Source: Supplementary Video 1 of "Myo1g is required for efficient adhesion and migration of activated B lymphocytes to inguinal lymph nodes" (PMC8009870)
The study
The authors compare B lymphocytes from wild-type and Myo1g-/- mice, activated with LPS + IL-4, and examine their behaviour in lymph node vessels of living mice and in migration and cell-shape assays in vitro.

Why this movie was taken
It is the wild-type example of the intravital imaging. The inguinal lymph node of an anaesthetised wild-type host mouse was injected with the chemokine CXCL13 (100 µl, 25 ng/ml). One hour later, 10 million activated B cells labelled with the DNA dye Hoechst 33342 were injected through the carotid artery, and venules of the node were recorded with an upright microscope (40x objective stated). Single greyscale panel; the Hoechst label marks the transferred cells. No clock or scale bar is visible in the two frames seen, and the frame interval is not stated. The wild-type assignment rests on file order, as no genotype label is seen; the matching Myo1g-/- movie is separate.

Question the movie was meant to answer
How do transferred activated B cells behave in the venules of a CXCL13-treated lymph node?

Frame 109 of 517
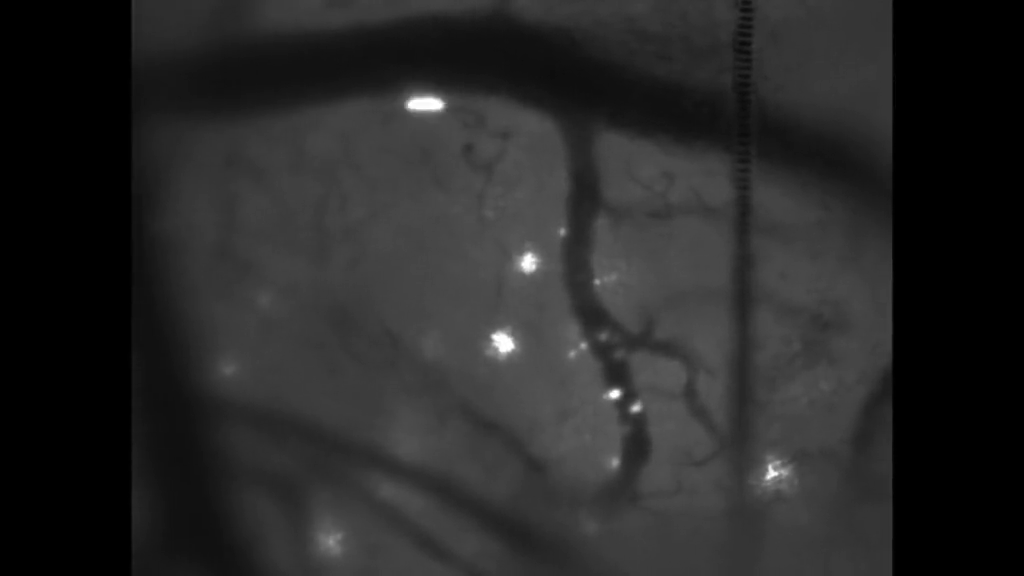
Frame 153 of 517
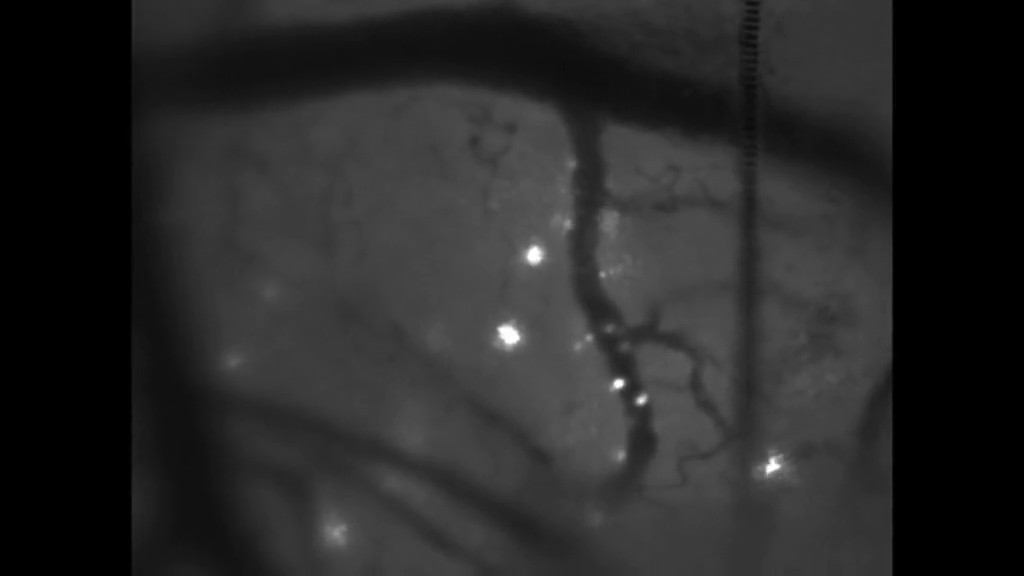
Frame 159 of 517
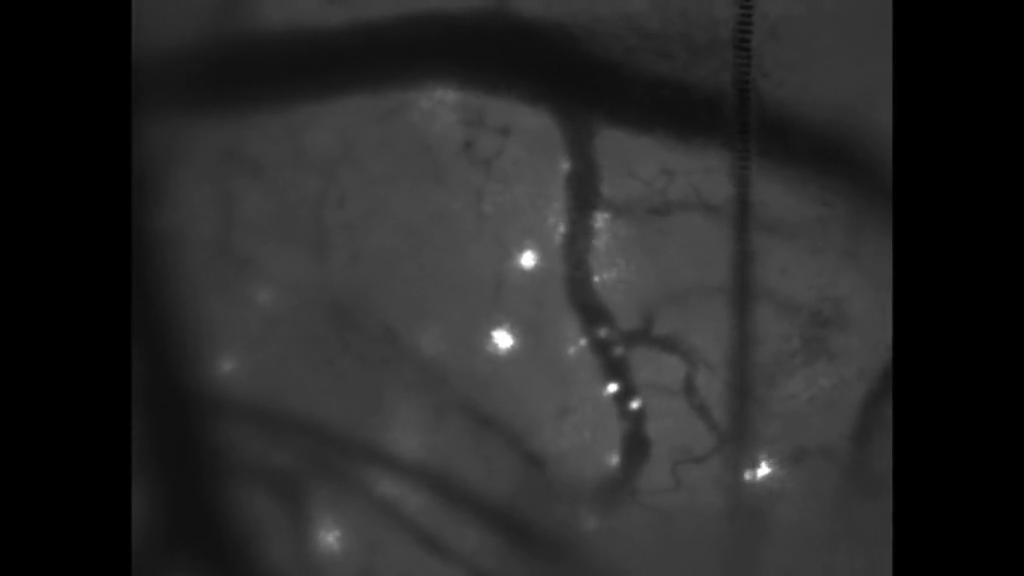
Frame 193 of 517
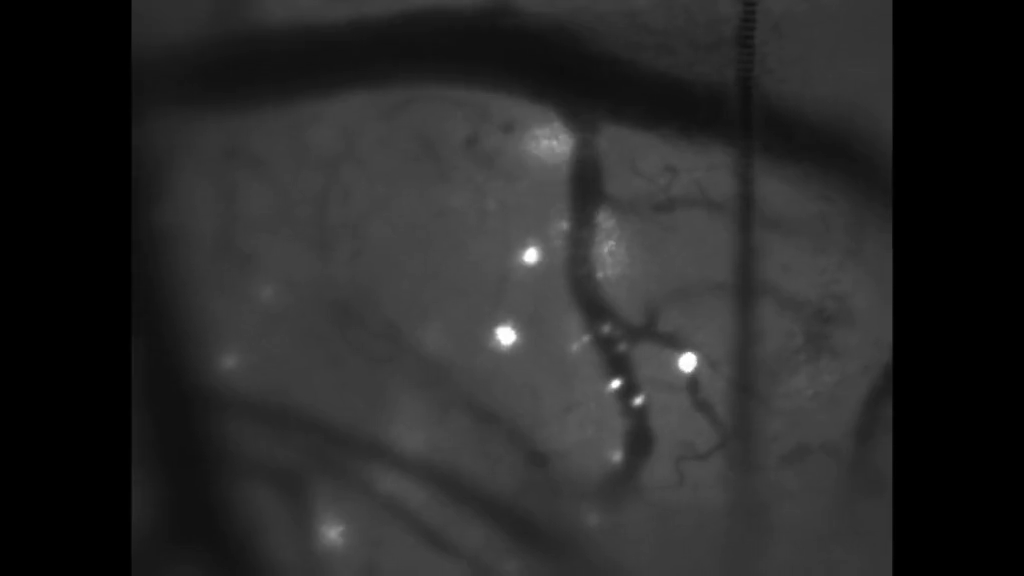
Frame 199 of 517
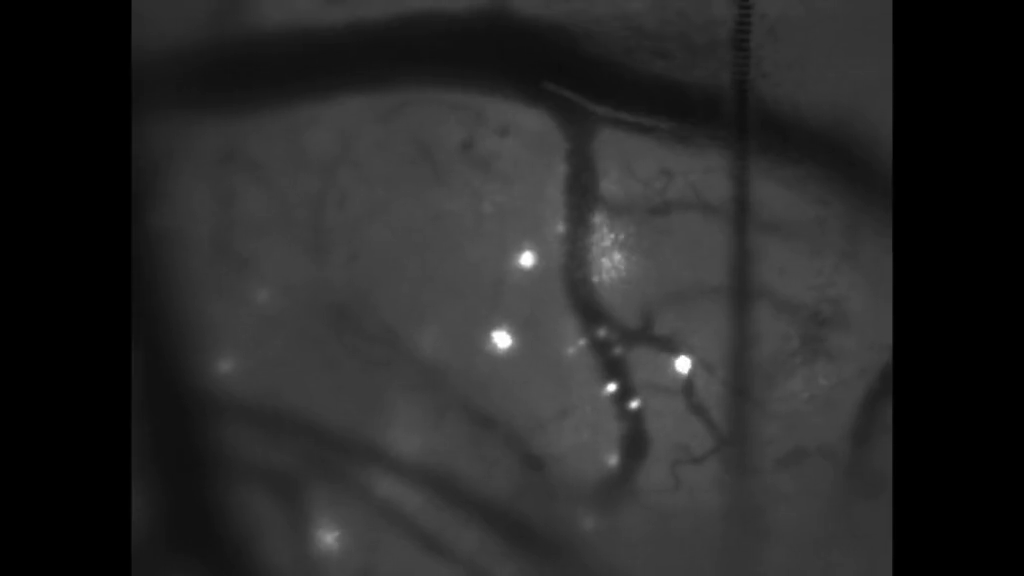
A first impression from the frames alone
Two B-cell objects in turn use one slow, unseen route beside the trunk and venule, and the first appears to wait there until the second arrives. Seen: a bright object advances along the trunk edge at 103-118, and a granular glow then flanks the upper venule from about 123. A second object retraces the trunk-edge path at 158-197. The glow is nearly stationary from about 153 to 193. When the second object vanishes at the venule mouth (197-198), the glow broadens and brightens, then moves off the wall toward the upper tributary (220-235) and is gone by 249. Inference: an arteriole or other companion vessel under the venule carries cells inward, and the first cell or clump plugs a narrowing until a second joins it and the pair moves on. If so, arrival of another cell could help dislodge a plug, and B cells may be held on the inflow side as well as in venules. Alternatively, the second object simply sank and the first left independently.

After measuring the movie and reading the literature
Two labelled bodies share an unseen side vessel
In one living mouse lymph node, two glowing B-cell bodies crept one after the other along the same hidden path against the flow in the visible veins and probably overlapped at one spot, but nothing shows that the second one freed the first.

What cannot be tested comes first. The movie has no vessel-wall or plasma label, no depth stack and no clock, and it contains one apparent meeting. Which vessel carries the cells, whether the two bodies touch, and what frees them are inference.

What is seen is real. The file repeats each acquired image about five times, so the passage holds about 30 images. A first bright body moves right along the trunk edge, dives at the venule mouth and continues as a granular glow on both sides of the dark venule, as light from a deeper source would look. It slides down until about f160 and is quiet at f165-185. A second body takes the same edge and reaches the mouth at f195. At f200 a glow appears along the upper venule that none of 36 quiet images matches, and at f205 it has gone while the waiting site brightens strongly. The simplest reading is that the second followed the first to the same place. This hand-over rests on one image, and matching the glow pattern to the first body's path gave only weak agreement.

The visible veins are an unlikely route. The one cell tracked rolling up the venule turned left along the trunk, so both bodies move against venous drainage. A companion arteriole or precapillary fits best, though none is visible.

That the second body freed the first is not supported. Between f185 and f190 the first body's speckle changed completely (correlation 0.02) while five stationary spots stayed at 0.95-0.97. It had therefore moved while the second was still about 160 pixels away. Arrival could still have added to that movement, because the pattern kept changing afterwards. The one other long-stalled body left through a capillary after about 25 images with no visible joiner. After the meeting the light fell by half between f220 and f225 and vanished by f245, which looks like two departures, although depth changes could mimic it. In the Myo1g-/- movie one waiting glow brightened abruptly and stayed to the end; recompression limits that comparison. The remaining opened video is a microchannel assay.

Fig. 1, the supplement and the searched text do not report this. Feed arterioles of this node and temporary leukocyte plugs in brain capillaries are known. What remains is one more example, with a modest caution: some bright bodies in these fields may lie outside the visible venules. Whether the authors counted them cannot be told. Fast depth stacks with a plasma label, and many plugs with and without followers, would settle the release question.

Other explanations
R1. The second body sank or left another way and the first rose independently (about 25%). For: brightness depends on depth, and light kept rising for three images after f200; whole-region pattern match of the f200 glow to the first body's path was weak (0.15-0.24); a fast streak is in the trunk at f200. Against: upper-venule glow at f200 (0 of 36 quiet images as high), simultaneous rise at the site, two-step loss. Similar trunk streaks occur at f215 and f220.

R2. The second body pushed the first out (about 8%). For: order of events in 1 case. Against: earlier movement and unaided release elsewhere.

R3. Perivascular channel of the venule, or a lymphatic (about 12%). For: it hugs the venule; PMC9715433 shows B cells crawling in that channel. Against: the path continues along the large trunk in steps of about 50 px per image.

R4. Focus change, reflection or encoding (below 3%). Stationary spots keep correlations of 0.88-1.00 through f165-215 while the glow changes.

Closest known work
PMC11537984 (opened) is nearest: leukocytes stall at narrow places in brain capillaries, with measured stall durations. Same: temporary plugging and release. Differs: brain, neutrophils and monocytes. 

PMC3616017 (opened): intravital study of the inguinal node's main feed arteriole, which leads to capillaries and then high endothelial venules. Same: the inflow anatomy inferred here. Differs: no such cell tracking in the passages read.

PMC9715433 (opened): T and B cells crawl in a perivascular channel and share exit hot spots. Same: B cells reuse a place beside a venule. Differs: extravasated crawling.

PMC10399222 and PMC13197843 (search openings only): lymphocytes trapped in lung capillaries; tumour clusters splitting at capillary forks in devices.

Left as new: only an example of two transferred B-cell bodies using one probable inflow path in a lymph node. Arrival-triggered release was not found in the passages read, and is not shown here.

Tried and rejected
Speckle fingerprinting of the second body's path against the first's was weak (0.15-0.24); regional intensity was used instead, and the first body at f125-150 serves as its positive case (7.8-10.6 at f125-145, 6.2 at f150). Allowing a shift raised the f185-190 match only to 0.36. An earlier sharpness check used a patch crossed by a moving cell and was replaced by stationary spots. A check returned nothing and was rerun as a check. A patch in the Myo1g-/- movie missed the object and was replaced. Summed light was rejected as a cell count because it varies with depth. The automatic stall list breaks and merges tracks, so it was used only for the pauses quoted. The left-hand body at f335-360 was considered as a second stall control and rejected because it keeps moving. Physical speeds were not attempted.

